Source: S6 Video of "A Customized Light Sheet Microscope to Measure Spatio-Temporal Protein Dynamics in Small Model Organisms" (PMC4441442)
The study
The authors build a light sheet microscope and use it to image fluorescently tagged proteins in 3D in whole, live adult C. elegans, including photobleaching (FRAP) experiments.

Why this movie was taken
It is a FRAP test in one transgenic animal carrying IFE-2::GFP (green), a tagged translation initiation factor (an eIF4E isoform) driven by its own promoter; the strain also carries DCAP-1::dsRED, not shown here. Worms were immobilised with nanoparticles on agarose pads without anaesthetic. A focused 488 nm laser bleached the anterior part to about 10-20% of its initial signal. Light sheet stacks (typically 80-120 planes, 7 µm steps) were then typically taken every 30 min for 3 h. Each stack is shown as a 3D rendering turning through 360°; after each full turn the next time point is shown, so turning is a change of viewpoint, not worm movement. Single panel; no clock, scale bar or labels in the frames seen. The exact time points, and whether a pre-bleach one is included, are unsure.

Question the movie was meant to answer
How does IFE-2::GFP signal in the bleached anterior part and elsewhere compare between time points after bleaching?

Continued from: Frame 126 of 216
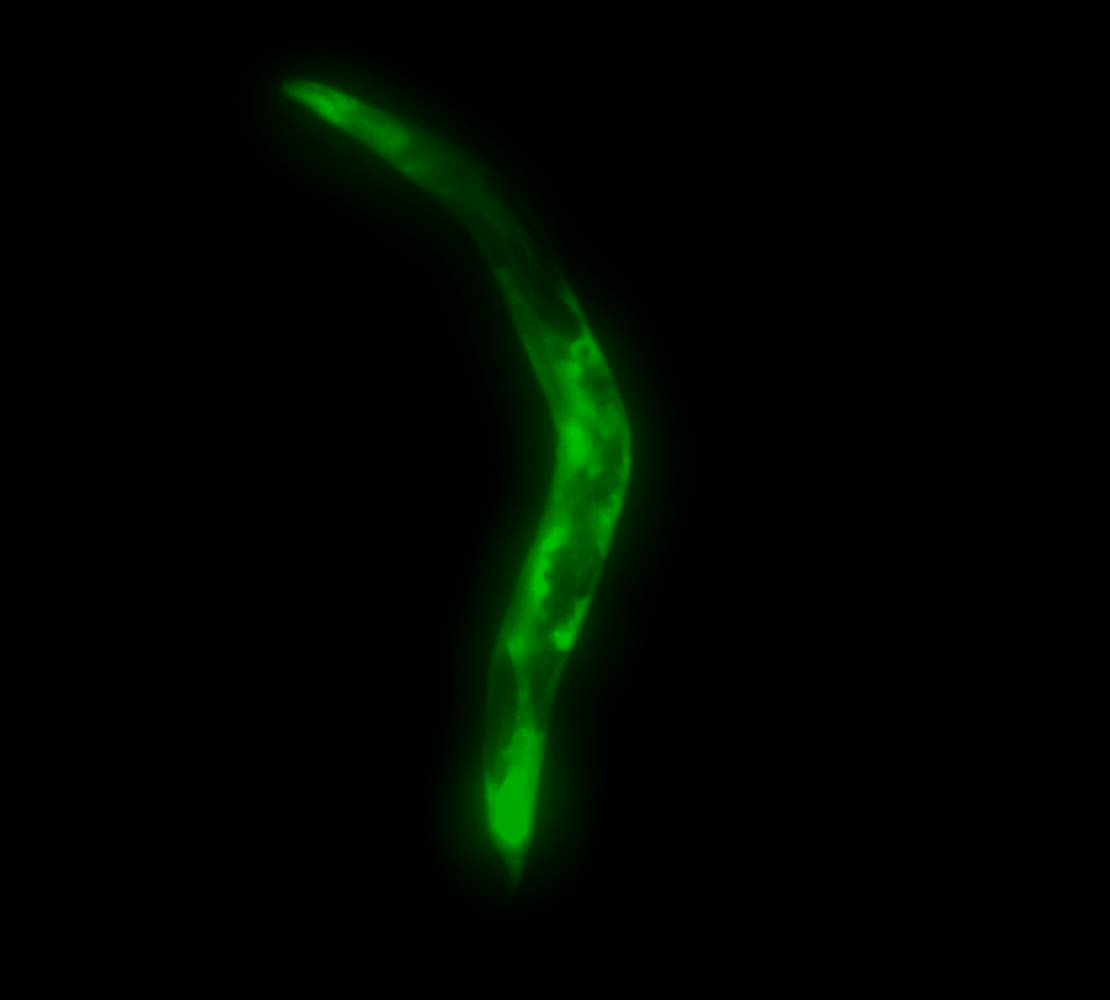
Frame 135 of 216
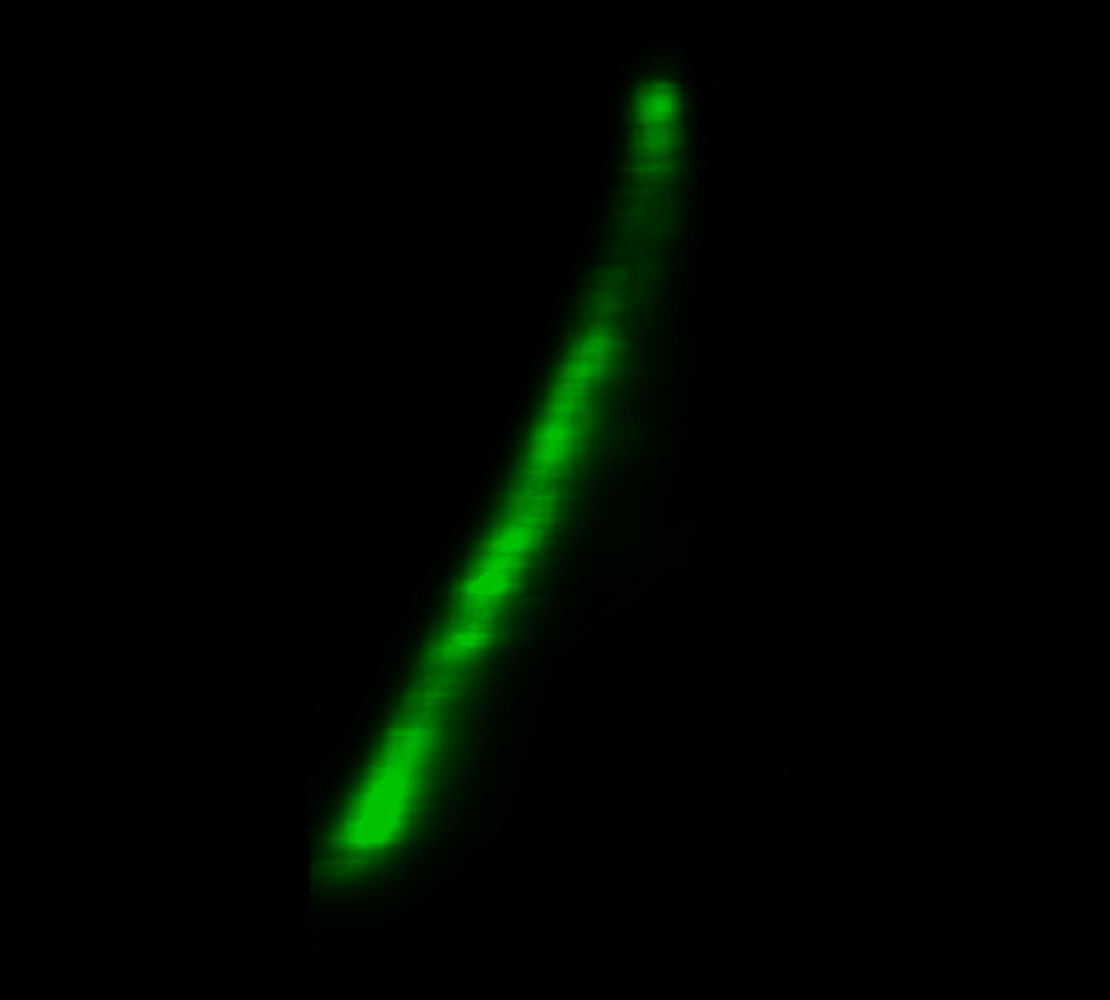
The animal's IFE-2::GFP distribution did not visibly change. This quarter-turn brings the same, probably fourth, stack edge-on, so the body straightens and the two trunk strands merge only by overlap. The stretch behind the head stays dimmer than the trunk through the body's depth, so its recovery is partial from this side as well and no fully refilled tissue was hidden.

The tail-end tissue keeps an abrupt front edge through the turn, and so does a much fainter step behind the dark stretch. Each step occupies only part of the body width, as expected where neighbouring cells with different protein levels meet, although depth blur makes edges look flatter here and the bleach limit could contribute to the anterior one. I can now guess at the tail-end mass: its position and continuity with the narrow strand suggest the rearmost intestinal cells, where transgenes in other strains are often strongly expressed.

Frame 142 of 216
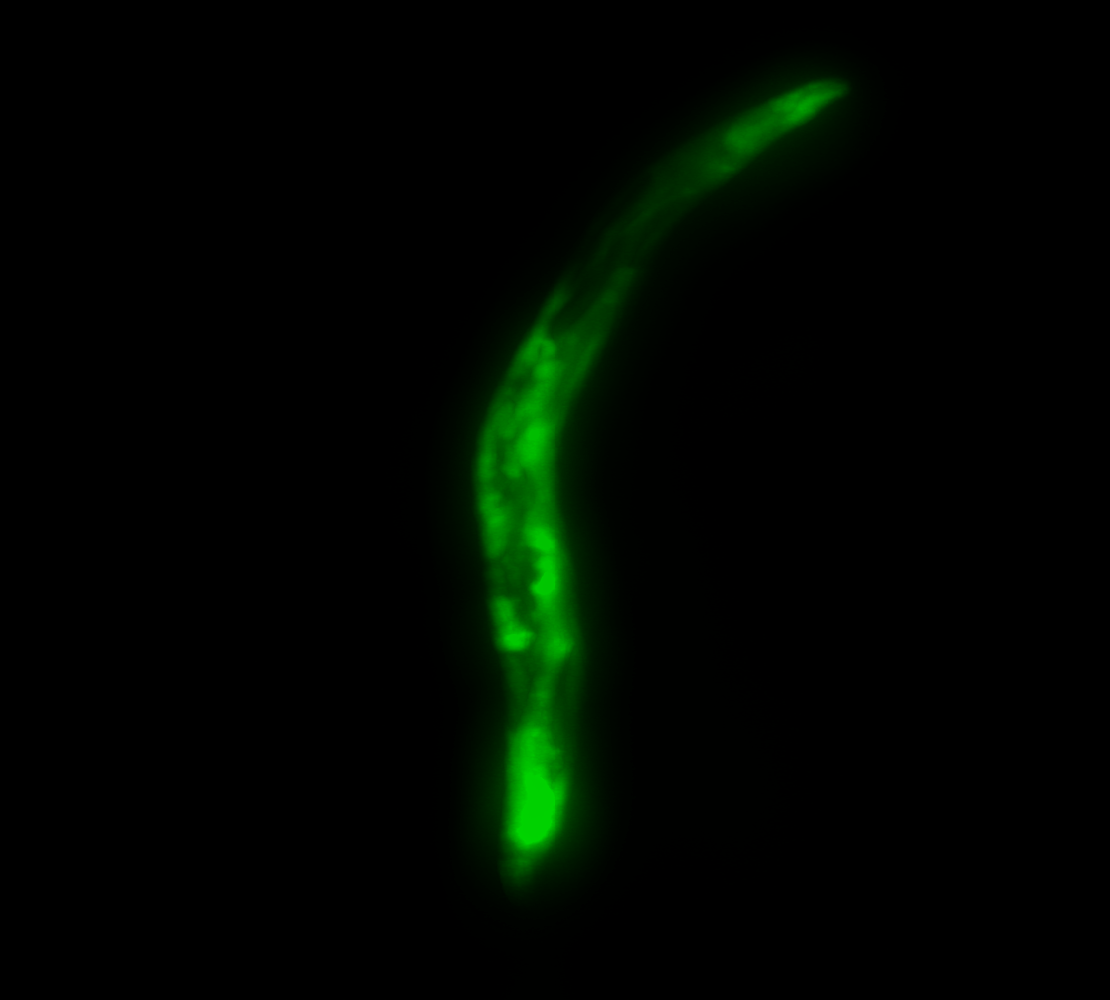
The animal's IFE-2::GFP distribution did not visibly change. The view turns from edge-on toward face-on, and this is probably still the fourth stack, so the trunk strands separating is not movement of tissue or protein. The stretch behind the head is still dim, but thin lengthwise strands now stand out in it more clearly than in the first stack. Recovery there is therefore partial and carried in part by slender structures, which could be body-wall muscle, hypodermal ridges or strips of gut too fine to tell apart.

The step behind that stretch and the front edge of the tail-end tissue both survive the turn, so I gave depth blur too much weight last time. Both probably mark real borders, such as cell edges, although the bleach limit could still contribute to the anterior one.

The signal-rich mid-trunk tissue has a scalloped inner margin against the dim compartment. Rounded oocytes or embryos pressing into the intestine would probably produce this outline, with the dim compartment being gonad or uterus. If so, the strip's scalloped shape reflects anatomy, and only its reduced saturation since the earlier stacks suggests signal loss.

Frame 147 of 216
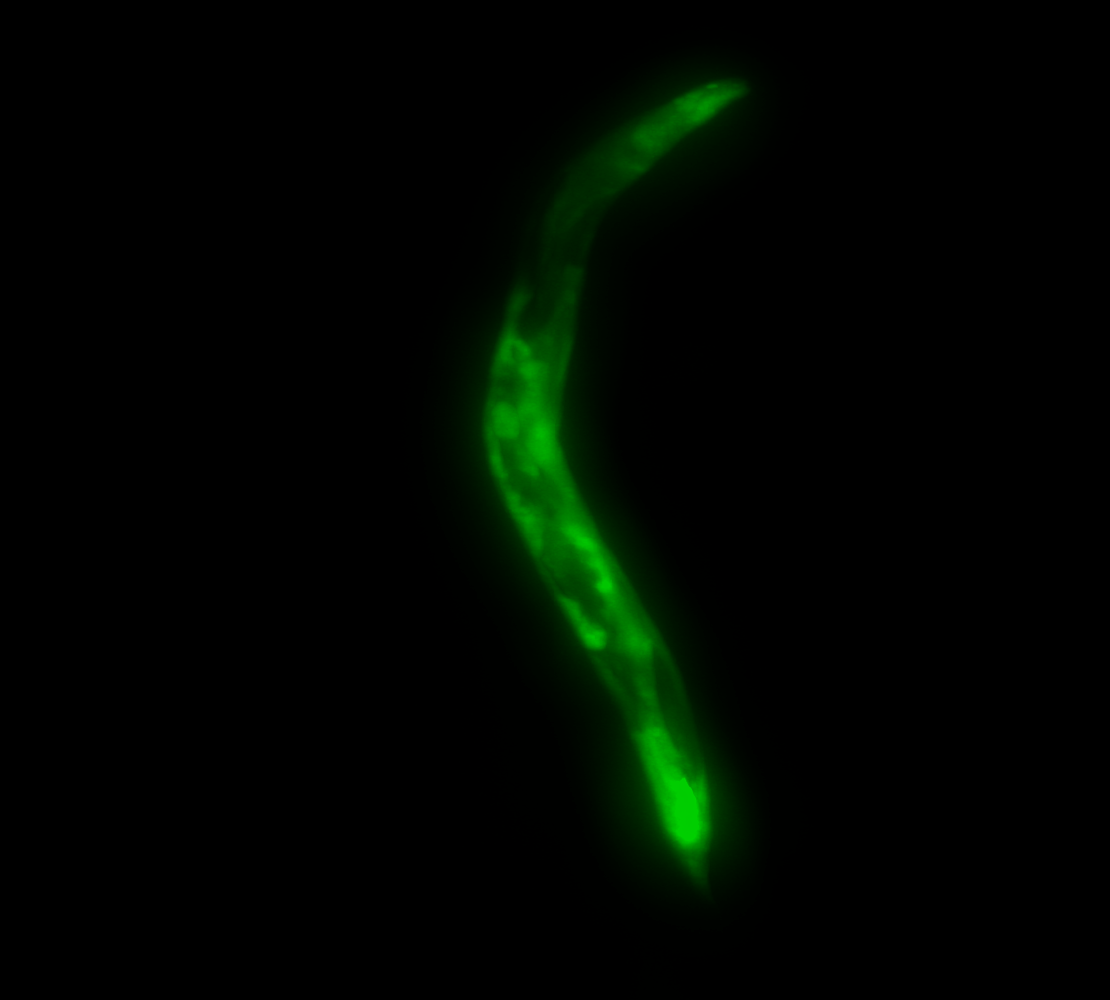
The animal dims across its trunk while its anterior holds steady, as this interval crosses into what is probably the fifth stack, up to about 2 h after the first. The trunk falls by about 8-9% as the stack changes and the saturated part of the tail-end mass shrinks by more than 40%, but the stretch behind the head and the head keep their levels. A body-wide loss, from bleaching by successive scans or a darker display, could therefore be masking further anterior recovery; alternatively the anterior simply paused while the trunk lost protein. A narrower trunk-to-anterior contrast does not by itself mean recovery, so this step is the least certain.

The rounded body in the front trunk brightens by about a sixth against this trend and without changing place, so a display change cannot explain it. IFE-2::GFP is probably accumulating there.

The turn again shows the dim, lens-shaped compartment beside the narrow strand ahead of the tail, bounded outside by a thin signal-bearing rim. The compartment is probably gonad, squeezing the intestine into that strand, and the rim probably hypodermis or body-wall muscle.

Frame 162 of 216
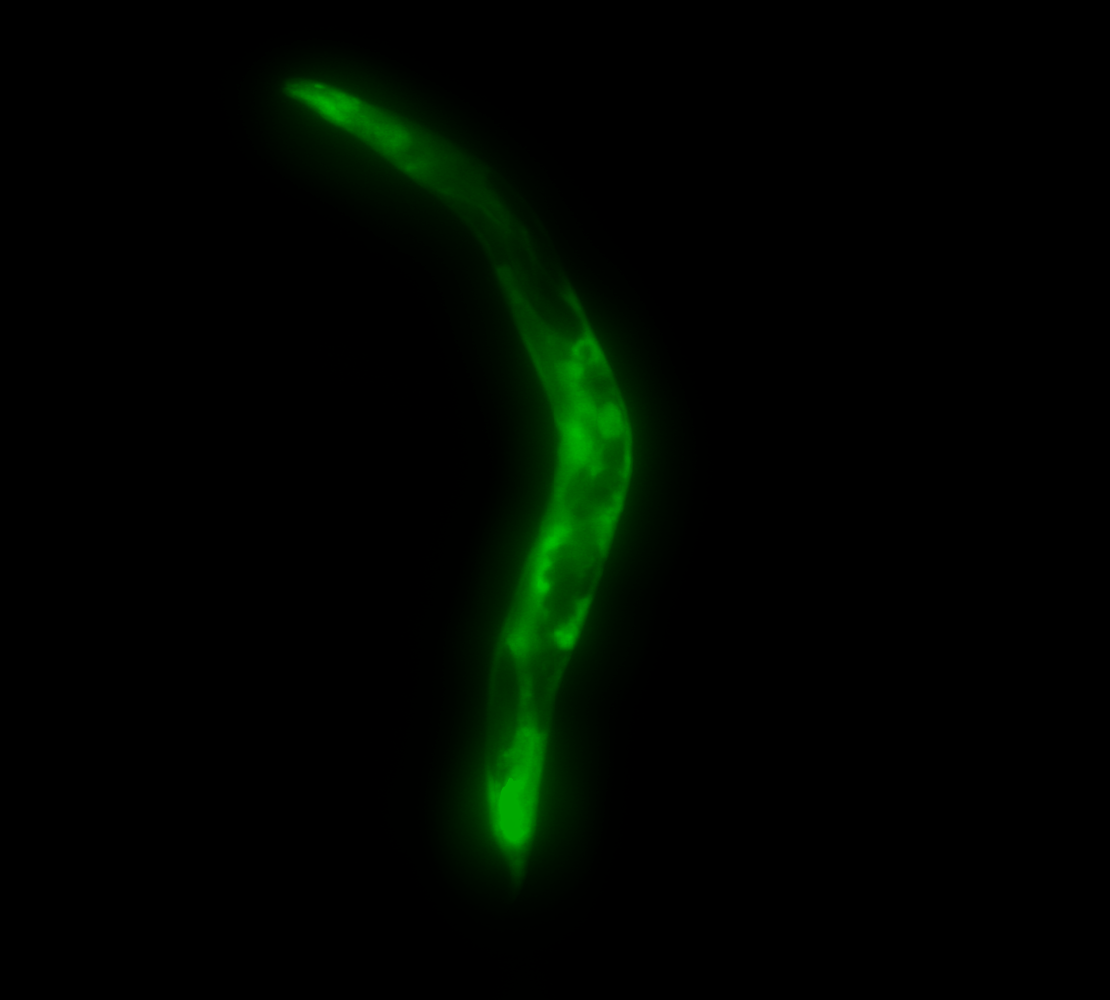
The animal's IFE-2::GFP distribution did not visibly change. This half-turn probably shows the fifth stack from its opposite face, so it adds no recovery time. The stretch behind the head keeps its partial recovery, at nearly 1.9 times its first level but still well below the trunk. The saturated part of the tail-end mass keeps roughly the same extent despite dimming, which favours a lasting difference from the fourth stack over a pure viewing effect.

The two trunk strands separate again after passing edge-on, and they end differently. One continues through the narrow waist to the tail-end tissue, as intestine should. The shorter one stops bluntly at the rear of the dim compartment, so it is probably reproductive tissue or a fold of intestine rather than a second continuous tube.

At the trunk's front, a small ring surrounds a dark centre, with a rounded bright body behind it. The ring and the blunt end lie on the same side of the body, about 40% and 72% of the way along it, with the rounded body and dim compartments between. DCAP-1 foci cluster at both places in a companion recording of the animal. They may be the two spermathecae at either end of the uterus, the ring being a hollow organ seen in outline; oocytes pass through the spermatheca before entering the uterus (PMC8531952). A cell with a nucleus low in this cytoplasmic protein would look similar.

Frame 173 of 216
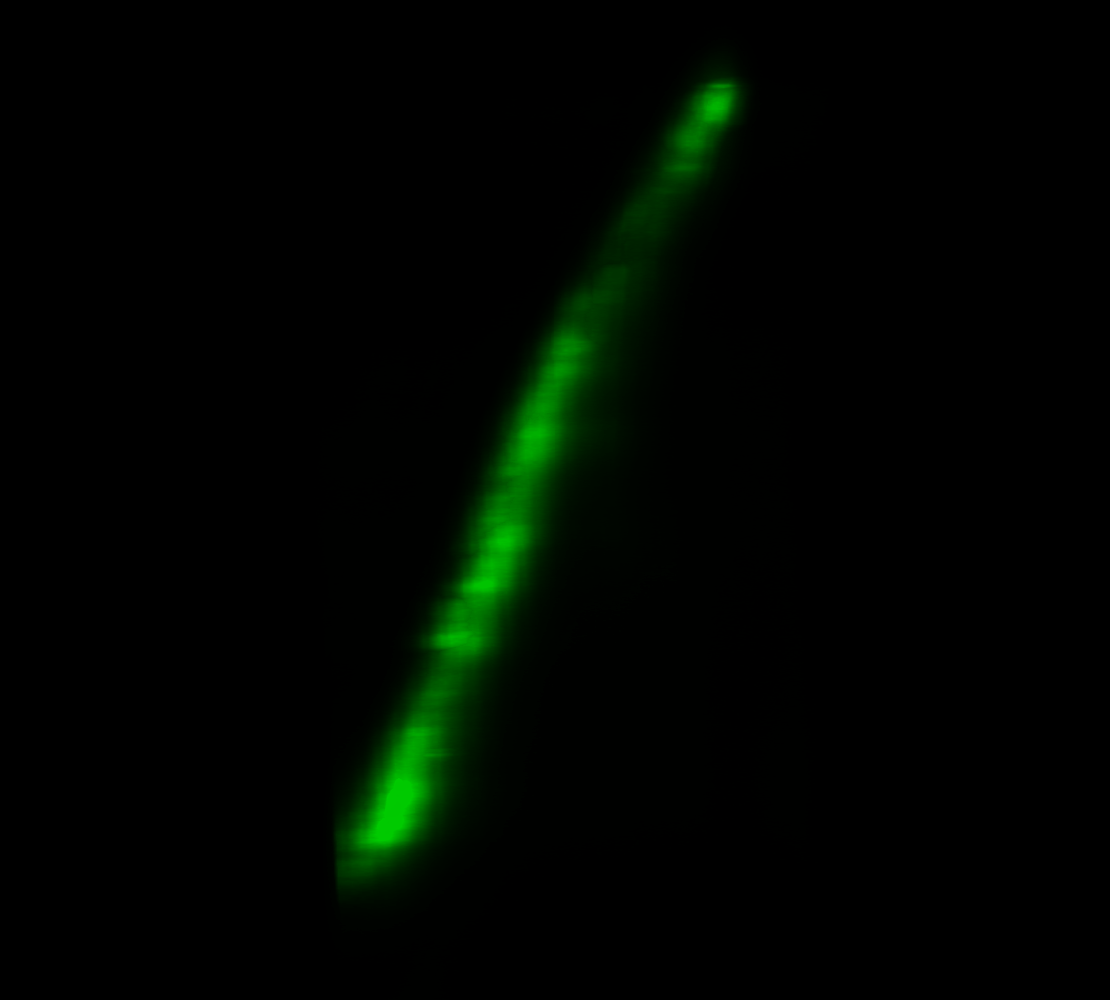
The animal's IFE-2::GFP distribution did not visibly change. This quarter-turn probably shows the fifth stack edge-on, so no recovery time has passed, and the brighter head tip and tail reflect more tissue stacked along the line of sight rather than new protein. The stretch behind the head stays dimmer than the trunk through its depth, and the faint step behind it survives.

The body's curve disappears edge-on, so the bend lies almost entirely in one plane. *C. elegans* bends dorsoventrally and normally lies on its side, so the face-on views are probably lateral, and the strands flanking the dim compartments probably lie toward the dorsal and ventral sides. That fits intestine displaced by gonad or uterus.

The shorter strand merges with the continuous one by overlap, yet signal still falls sharply behind its blunt end, and the waist stays weak. The strand therefore probably ends there, rather than continuing hidden at another depth.

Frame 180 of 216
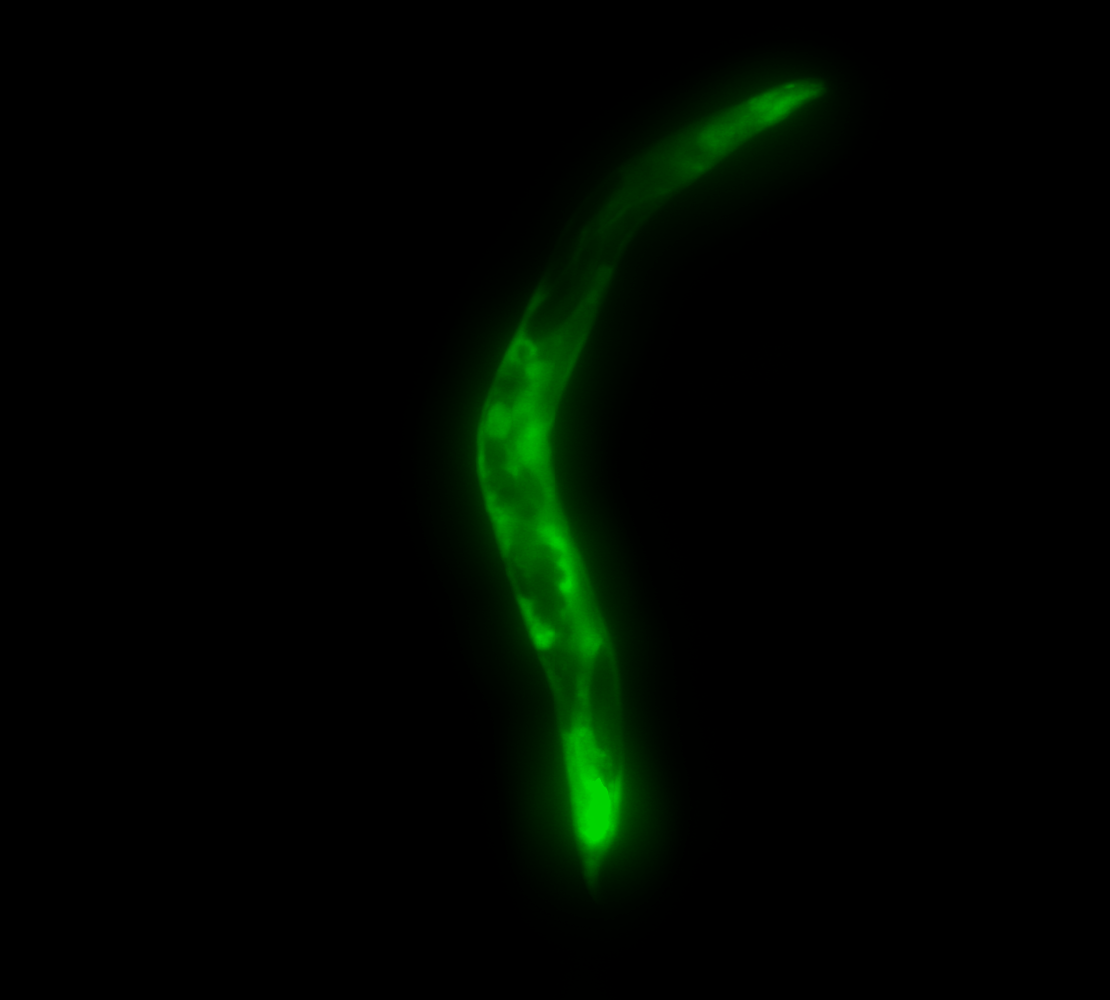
The animal's IFE-2::GFP distribution did not visibly change. This quarter-turn probably completes the fifth stack, so the stretch behind the head is still faint without time for further recovery. The saturated tail-end tissue narrows only gradually, without the sudden drop seen near earlier stack changes. That modestly supports those drops being differences between stacks.

Face-on, the shorter trunk strand again ends bluntly, and only the other continues through the waist. There it slants as a thin band between two dim regions before widening abruptly into the tail-end tissue. If the band is intestine, the gonad's posterior arm, which normally folds back on itself, could squeeze it from both sides, although the dim regions need not both be gonad.

The small ring at the trunk's front, seen earlier from the opposite face, reappears here. Its dark centre therefore probably spans much of the structure's depth, but 7 µm plane spacing cannot separate a nucleus from a hollow organ.

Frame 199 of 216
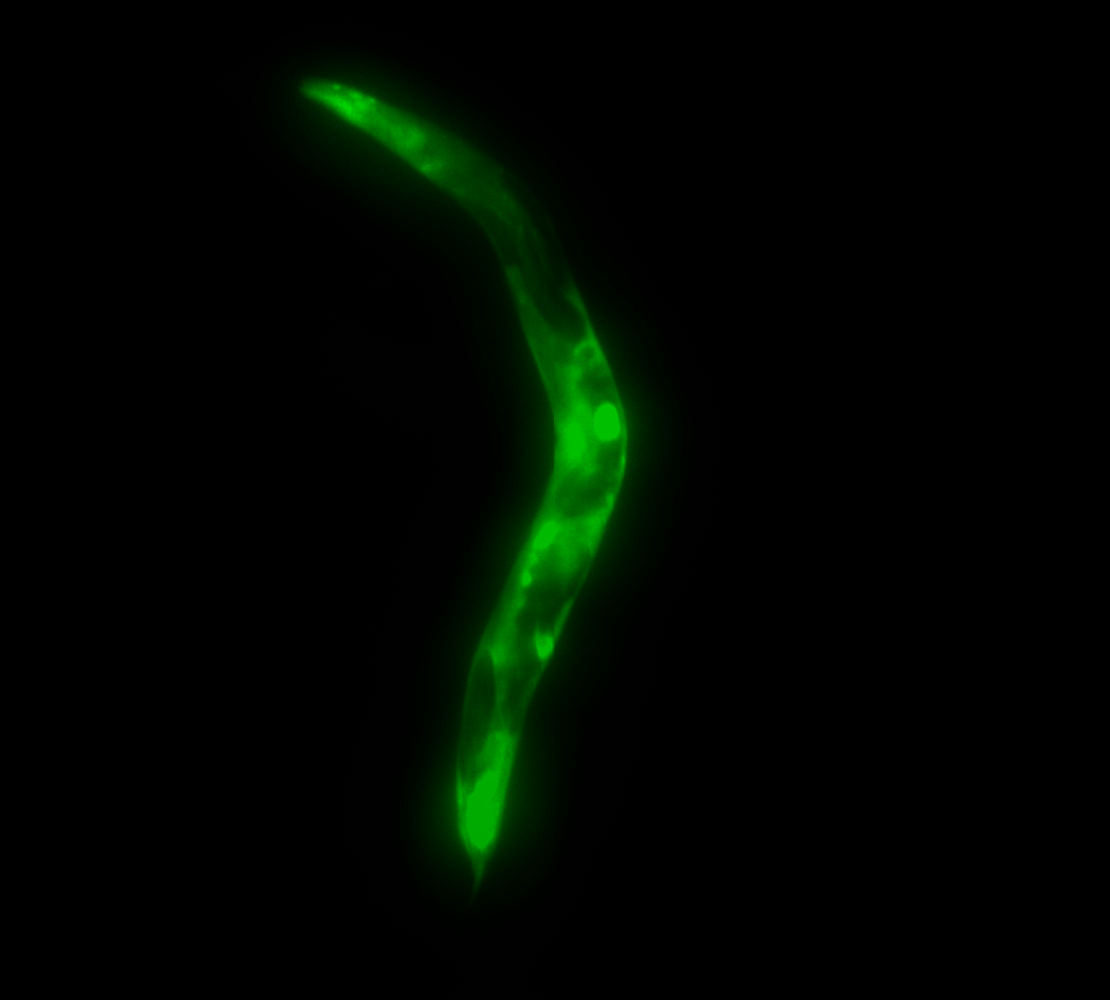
The animal's trunk changes abruptly and unevenly at what is probably the switch to the sixth stack, up to about 2.5 h after the first. The rounded body behind the small ring goes from moderate to saturated while the view barely changes. It has brightened at each stack change since the fourth, at a fixed place, while the dark tissue behind it changed far less, so it is probably accumulating IFE-2::GFP rather than moving into view. It is an oval about 4-5% of body length by 3%, roughly 45-50 by 30 µm if this adult is 1.0-1.1 mm long, which is the size of an embryo. An embryo in the uterus switching on the transgene is my best guess.

The shorter strand thins, leaving a compact bright end, and the scalloped strip breaks into separate bright pieces. The ring and waist keep their places, so the whole worm has not shifted. Tissue was probably rearranged locally, perhaps by oocytes or embryos moving or gut shifting beside them.

The anterior rises again: the stretch behind the head by about 17% and the head by about 15%, against 7-13% in the trunk, and the tail-end tissue's saturated area widens too. Part of this is probably a body-wide or display brightening, but the stretch still gains slightly on the trunk. It is now about 2.2 times its first level, yet well below the trunk.

